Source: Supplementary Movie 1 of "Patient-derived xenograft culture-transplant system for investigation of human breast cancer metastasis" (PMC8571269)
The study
The authors take human breast tumours that are propagated in mice (patient-derived xenografts, PDX), dissociate them to single cells, and test 3D culture conditions for keeping the cells in vitro so that they can be engineered and transplanted back into mice for metastasis assays.

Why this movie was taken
It is part of the description of one culture condition, called MAT-E: cells in a 1:1 mix of matrigel (a basement membrane-rich semi-solid gel) and EpiCult medium. The cells are HCI010, a basal-like, ER-PR-Her2- PDX model. Imaging is of day 7 after seeding and covers 48 hours; the frame interval is not stated. It is a single greyscale transmitted-light view with no fluorescent marker described and no drug treatment mentioned. The paper calls the multicellular structures in these cultures tumour spheres. Movies 1-3 share one description, so what distinguishes this one is not stated. The stated scale bar is 100 µm, but no bar or clock is visible in the first and last frames.

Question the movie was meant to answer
How do the PDX cells and any multicellular structures behave over two days in this culture condition?

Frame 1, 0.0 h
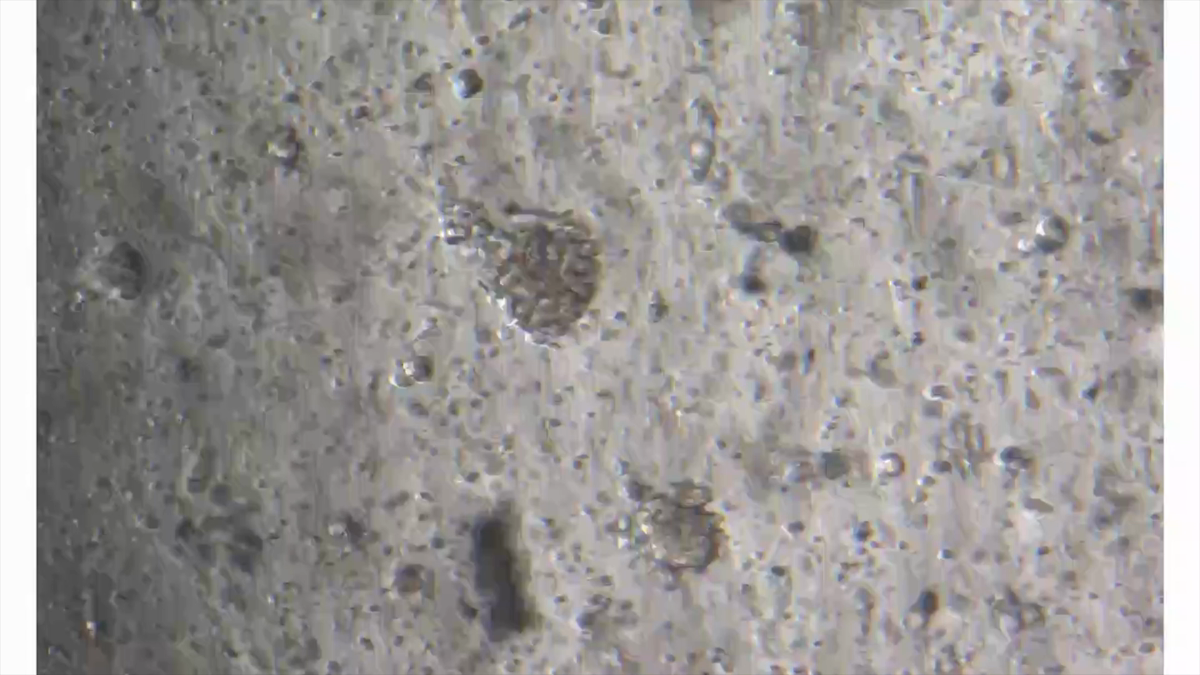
These basal-like breast tumour cells were seeded as single cells and have had a week in a laminin- and collagen IV-rich gel, which engages their integrins and stands in for a basement membrane. In such gels, carcinoma cells that survive dissociation generally rebuild cadherin contacts and divide into cohesive clusters; in other breast tumour organoids, basal-type cells at the rim can also pull on the matrix and lead invasion. The movie asks which of these behaviours HCI010 cells show over two days: growth, merging, migration or death.

At day 7 the population is very uneven. A few cells have become multicellular tumour spheres: two stand out, both compact and lumpy with cell-sized bumps and no obvious lumen. The larger sphere tapers at one side into a string of rounded cells, and the smaller one has loose cells at its margin. These could be cells leaving, joining or being shed, which a still cannot settle. Around them lie scattered round single cells, some bright-rimmed and probably intact, among many small dark particles that are probably dead cells and fragments, though without a viability marker that is a guess. Some bodies are blurred because they sit at other depths in the gel. Spheres may have arisen by division, aggregation or incompletely dissociated clumps.

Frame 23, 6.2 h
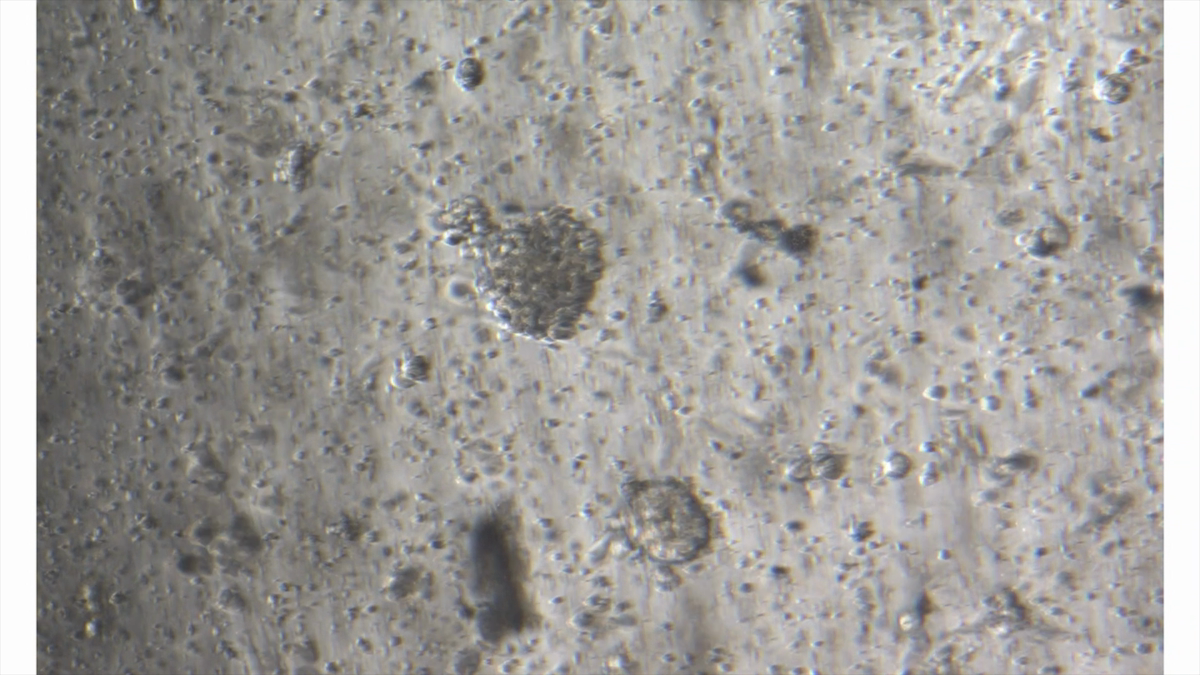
The tumour cells are mostly rearranging within their clusters rather than growing, with no clear size increase or division in either sphere over six hours. The larger sphere holds its place and keeps its side group of rounded cells attached, which makes rapid departure or shedding of that group less likely. Its cell borders look crisper, but the blurrier first frame could explain that.

The smaller sphere is livelier: its outline turns irregular around 2 to 3 h, then becomes rounder with a sharper rim by 6.2 h, with loose cells still on one side. Most neighbouring particles stay put, so its own cells are probably moving and pulling on shared junctions through actomyosin, although rotation or a focus change could contribute.

Elsewhere, elongated bodies become clearer from about 3 h, suggesting that some cells spread or crawl through the gel. They might be tumour cells or carried-over mouse stroma. One rounded body far from the spheres loses its outline by 3 to 4 h, through spreading, death or leaving focus.

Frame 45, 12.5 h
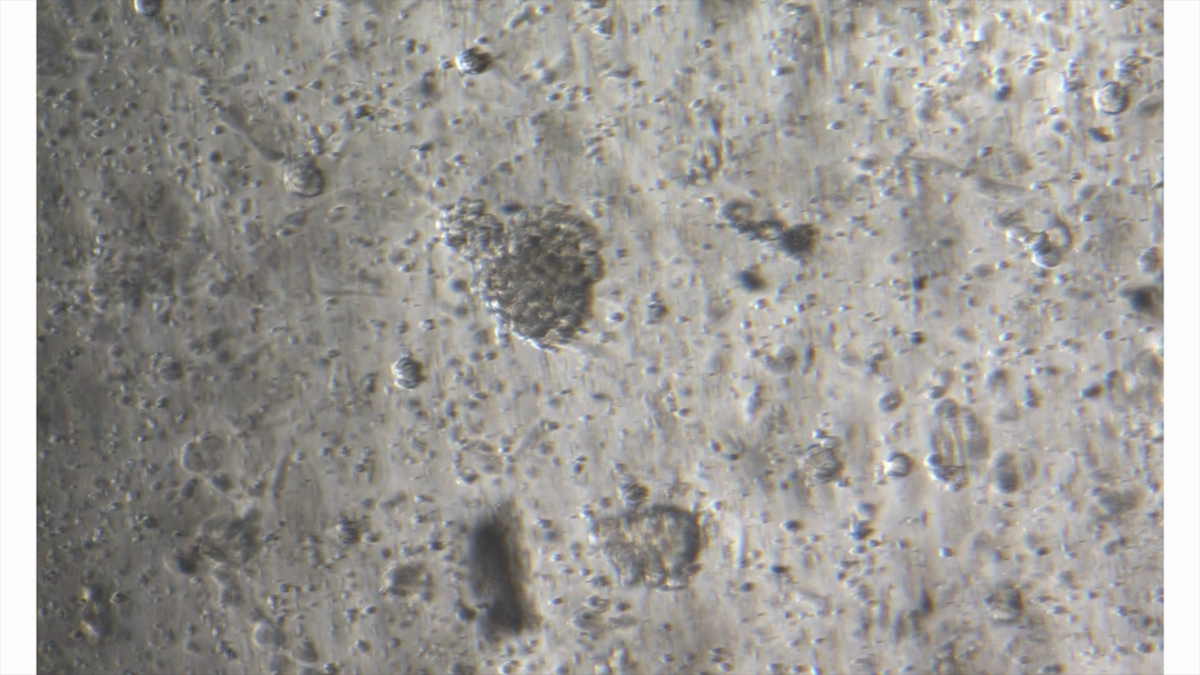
The smaller sphere is the most active structure: it shifts by about a third of its width while nearby particles stay put, and the loose cells on its flank become continuous with the main mass from about 8 to 10 h. Its outline goes from round to squarish, one rim smooth and the opposite side ragged. Its margin cells are probably being taken in through new cadherin contacts while actomyosin pulls the group along the gel, although overlap in depth could exaggerate the joining. The larger sphere keeps its side group and stays in place, with only a slight outward spread of its rim.

Single cells and small groups also switch between elongated and rounded shapes. Slender cells or processes lie in the gap between the spheres from about 7 to 11 h, then are hardly distinct at 12.5 h, as expected for cycles of adhesion and contraction in crawling cells; these could be mouse stroma. Above and to one side of the larger sphere, a ragged body becomes round by 12.5 h. To the right of the smaller sphere, two touching bodies become one compact unit between about 9 and 11 h, probably by tightening their contacts, though overlap could mimic this.

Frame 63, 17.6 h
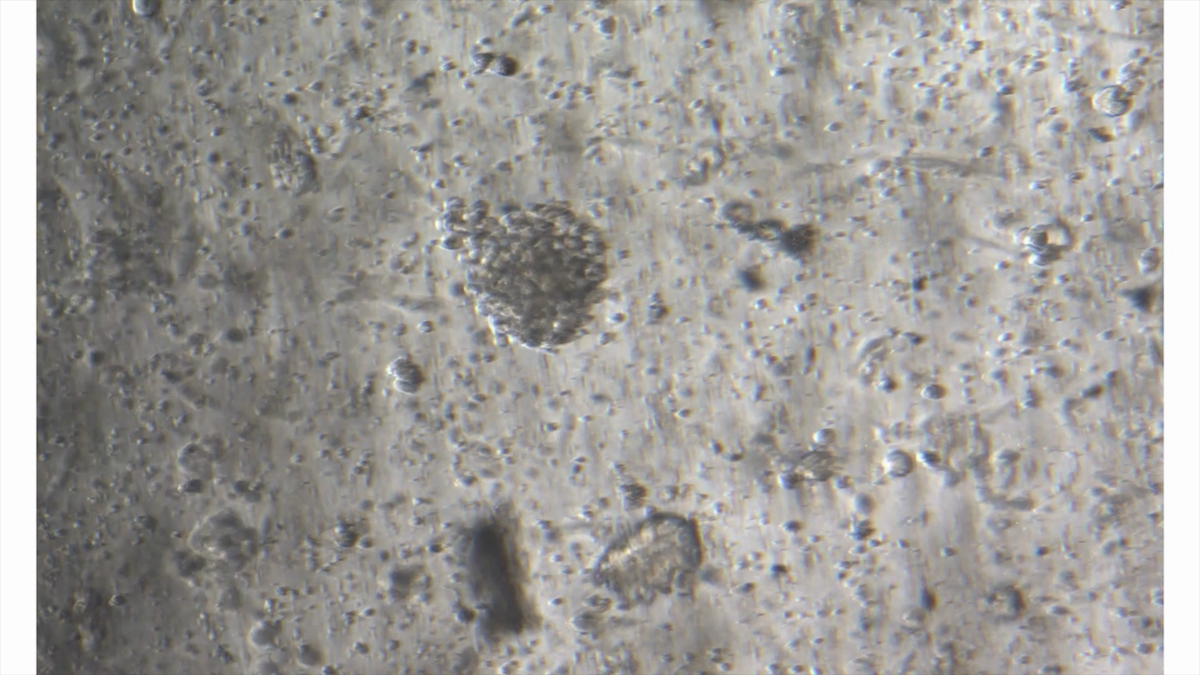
The larger sphere is now growing in outline: its footprint rises by about a tenth in five hours and its main mass widens on both flanks, while dark particles around it stay put. The widening fills in the angle beside the side group, whose notch is shallower from about 15 h, so the whole outline looks broader and rounder. Cell division is the simplest cause at this pace; flattening or cells moving into the plane could contribute. Its cells jostle far more than the particles outside, but no net turning in the image plane is apparent, which makes rotation a weak explanation for the side group's change.

The smaller sphere instead becomes angular and tapered, keeping one smooth rim opposite a ragged side. Its cells are probably pulling unevenly on one another and on the gel.

Outside the spheres, rounding proves reversible: the body that had rounded up beside the larger sphere is ragged again from about 14 h. A striated body to the right of the smaller sphere loses its outline over the same hours; its parallel streaks are probably optical, from a cell cluster lying out of focus. Slender processes become clearer beside the larger sphere and lengthen on its far side, consistent with crawling or probing by tumour or stromal cells.

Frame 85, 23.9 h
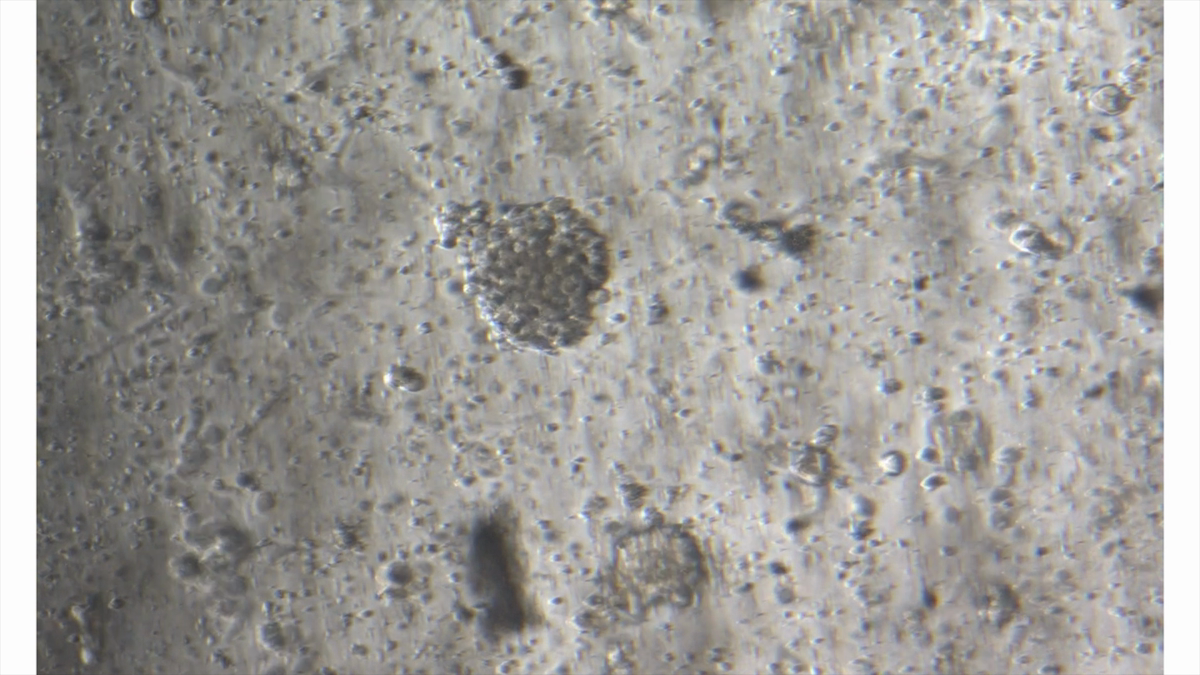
The larger sphere keeps growing: its footprint gains nearly another tenth, and its rim moves outward on both flanks while the particles beside it stay put. By 23.9 h it covers at least a quarter more area than in the first sharp frames, which division could explain, with flattening as a lesser possibility. Its side group stands out across a notch again, so growth of the main mass has not absorbed it.

Small groups reorganise without obvious growth. Between the two spheres and to one side, a group of two to four rounded cells stays in place while its cells turn about one another, stacked at first, side by side by about 20 to 22 h, then oblique. They probably keep cadherin contact while each cell crawls on its neighbours or the gel. The smaller sphere loses its taper and becomes squarish, probably through uneven contraction, although focus may contribute.

To its right, a flat, ragged body rounds into a compact, sharp-edged unit by about 22 h, as expected if its cells tighten their shared contacts. Its striated neighbour regains a defined outline from about 19.6 h, so the earlier loss there need not mean death. A curved, slender cell appears between the smaller sphere and the compact body near 21.9 h, and a similar one adjoins that body by 23.9 h; if it is the same cell, it has crawled there.

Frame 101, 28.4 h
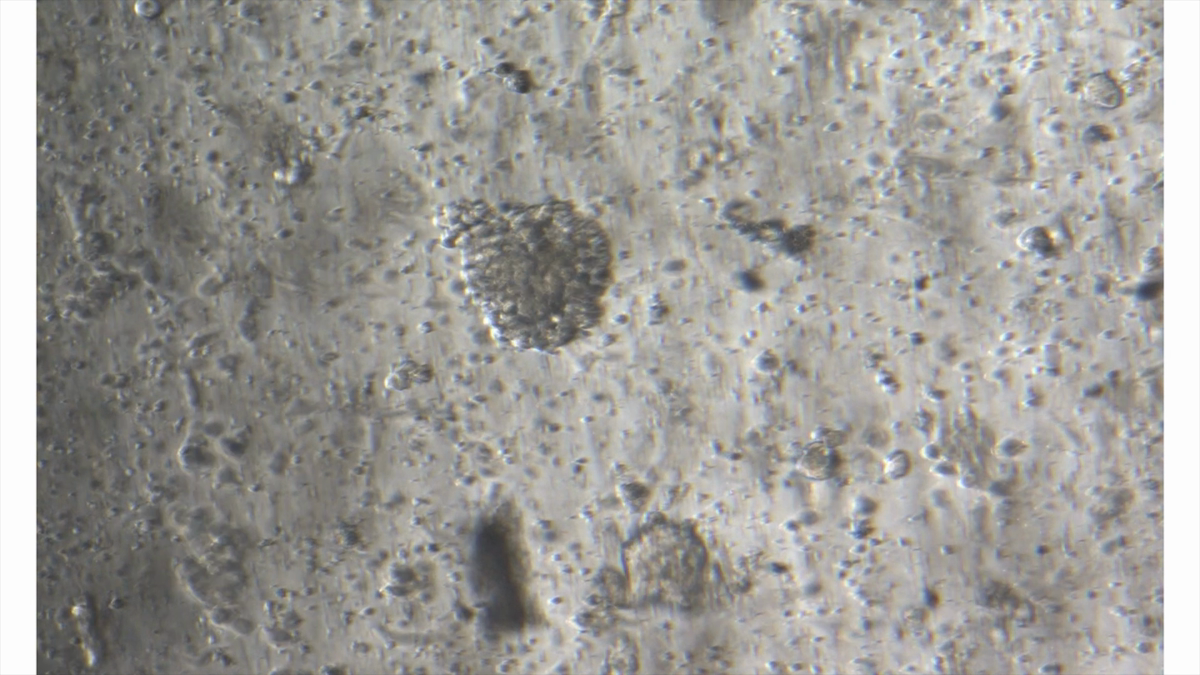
Growth of the larger sphere slows, as its footprint is nearly unchanged over these hours, while the smaller sphere begins to gain material on one flank. The larger sphere keeps its side group, which argues against steady departure or absorption; fewer divisions, loss balancing division, or tighter packing could each hold its size.

The smaller sphere goes from squarish to dome-shaped with a broad base. Faint material beside its right flank at about 25 h resolves into a group of small rounded forms touching the sphere by 27 to 28 h, reaching out by about half its width. These could be edge cells moving out, neighbours arriving or cells rising into focus, and nothing visibly detaches. A further small group lies against its opposite base.

The striated body becomes slanted and frayed from about 27 h, while small refractile bodies at its lower margin change position too. Because its streaks are probably optical, this may be a cluster rearranging out of focus rather than cells pulling on aligned neighbours. A long, slender process runs below the compact unit near 26.1 h and is indistinct by 28.4 h, fitting transient extension followed by retraction, or movement out of focus. The compact unit itself remains rounded.

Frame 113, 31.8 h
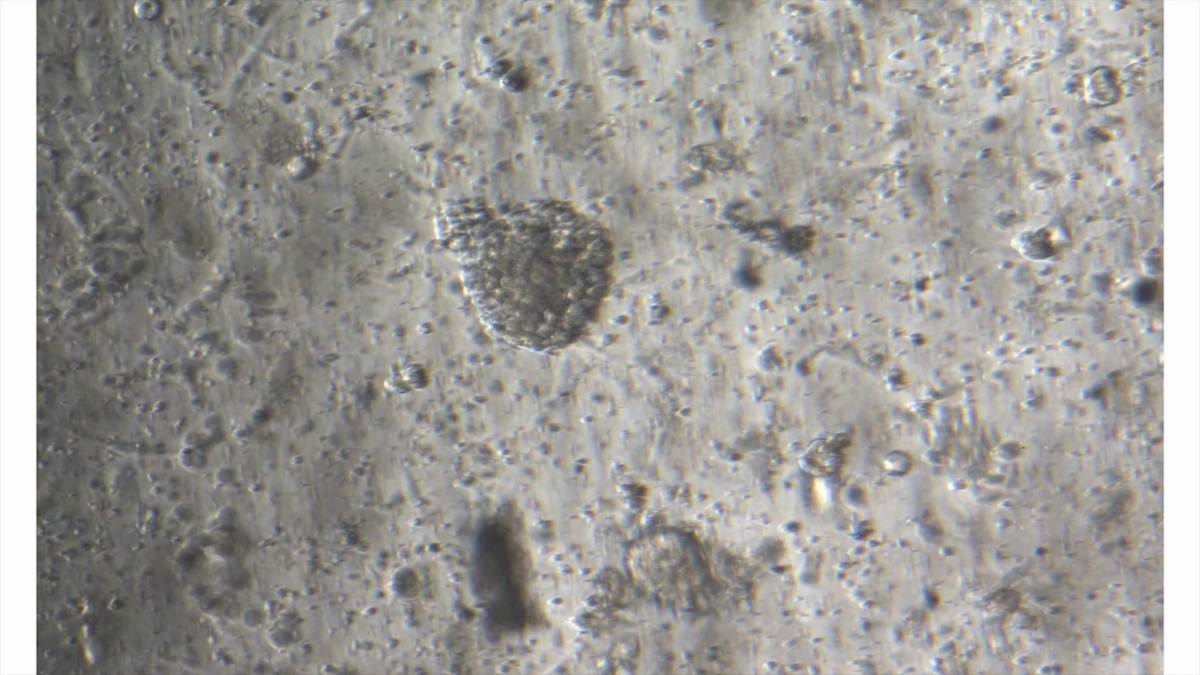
The smaller sphere gains a neighbour while the larger sphere holds its size. A separate cell lies just off the smaller sphere's right flank near 31.2 h, stretches to reach the flank at 31.5 h, and by 31.8 h is drawn up against the material that had gathered there. This fits a motile cell adhering to the sphere's edge cells and contracting onto them, so arrival, and not only outward spreading, probably builds that flank; overlap in depth cannot be excluded. The dome and its sharp right rim are lost as the flank broadens. The larger sphere keeps its side group.

The compact unit, rounded at 28.4 h, becomes lopsided from about 30 h as smaller rounded forms stand out at its upper edge. They could be its own cells shifting between contacts or newcomers joining. Above it, a slender process appears beside a small rounded body near 30.7 h and arches across the gel by 31.8 h. That speed fits actin-driven extension or crawling better than growth, though a cell entering focus could look similar.

The small bodies below the striated body rearrange and partly disperse around 29 to 30 h, while its streaks persist, so they are not rigidly bound to it.

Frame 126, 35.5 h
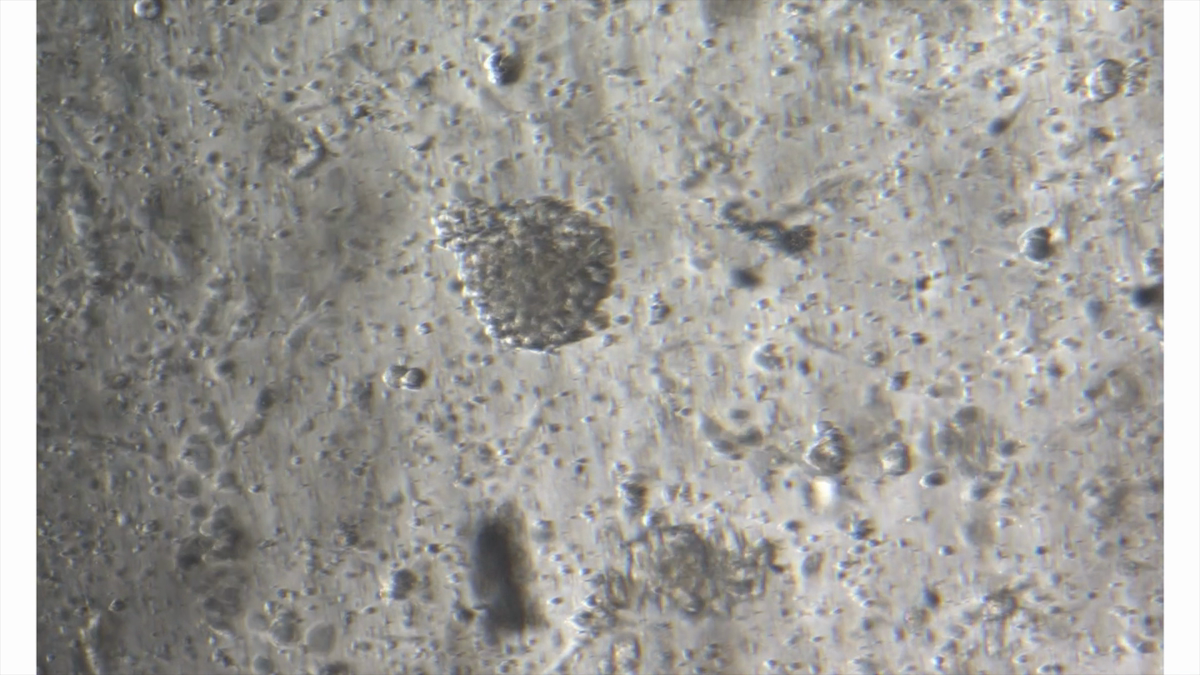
The smaller sphere's right flank is becoming a lasting outgrowth: the cell that arrived near 31.5 h stays as its dark tip and further material fills in behind it, so the flank now reaches out by well over half the sphere's original width. The main mass loses its smooth rim. Its edge looks fringed with short, parallel fingers, but these share one direction with streaks on other blurred clusters, so they are probably defocused cell edges and not invading cells. Recruitment, outward movement and division could each build the flank, and no cell visibly leaves.

The larger sphere resumes a slight increase in footprint, of a few percent. Its rim becomes bumpier as individual rounded cells stand out, and the notch beside the side group shallows; cell rounding or a focus change could each do this.

The compact unit again reverses: angular at first, it is taller around 34.4 h and rounded by 35.5 h, consistent with renewed contraction. A curved, slender form then reaches toward it from the smaller-sphere side, though contact is unproven. The arching process above is gone by about 33 h, and a straighter one lies nearby afterwards, fitting quick retraction and re-extension. The striated body looks rounder and blurrier after about 34.9 h, by rearranging or moving in depth.

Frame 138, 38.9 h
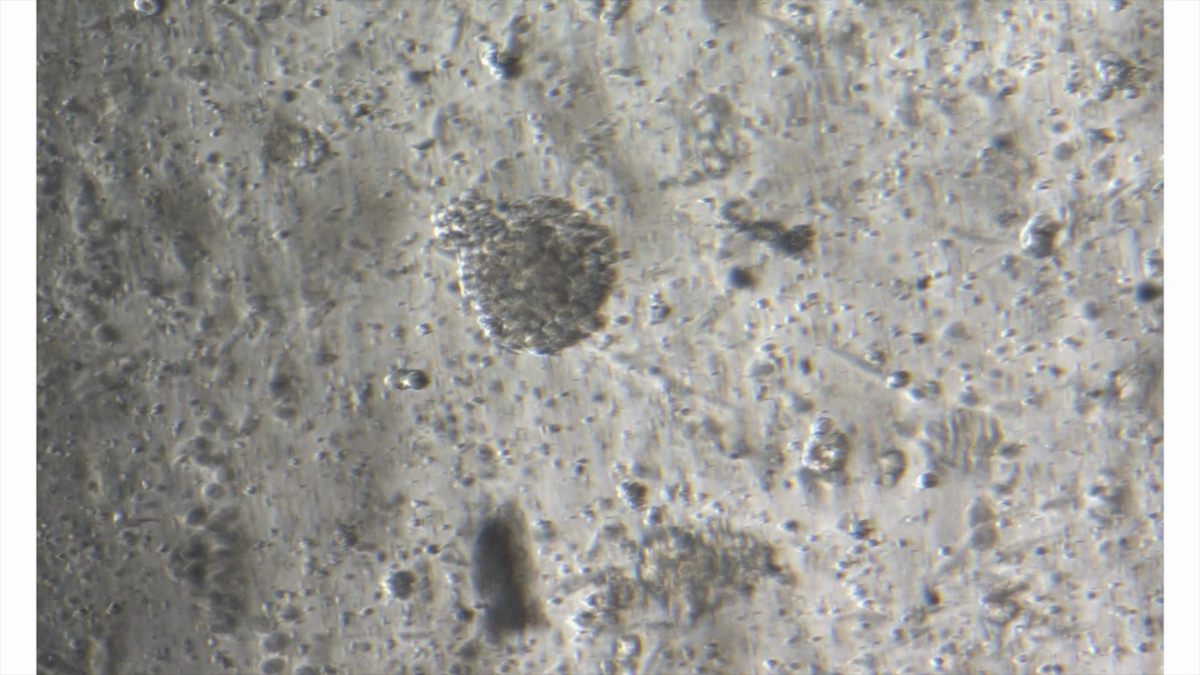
The smaller sphere keeps its outgrown right flank as one broad, ragged mass, and the whole structure edges toward that side: its opposite margin draws in while the flank holds its reach. The flank cells therefore seem to stay joined to the main body, and the group may be pulling itself along, although focus blurs its edge. The larger sphere changes little in size. Its notch deepens again, so the side group remains attached without merging. Faint slender processes also run from near its lower margin by about 38.3 h; their origin is unclear.

The striated body shows its streaks again from 36.1 h, so its earlier rounding was temporary or a focus effect. A cell to its right extends a long process toward it at 36.1 h, which bends and shortens from about 37.8 h and is indistinct by 38.9 h, as expected for actin-driven probing followed by retraction.

Below the striated body, a rounded cell carries a short process near 36.6 h and looks lobed around 38.1 to 38.9 h. Slender cells lie beside it at 37.2 to 38.1 h, so contact with a neighbour is at least as plausible as division.

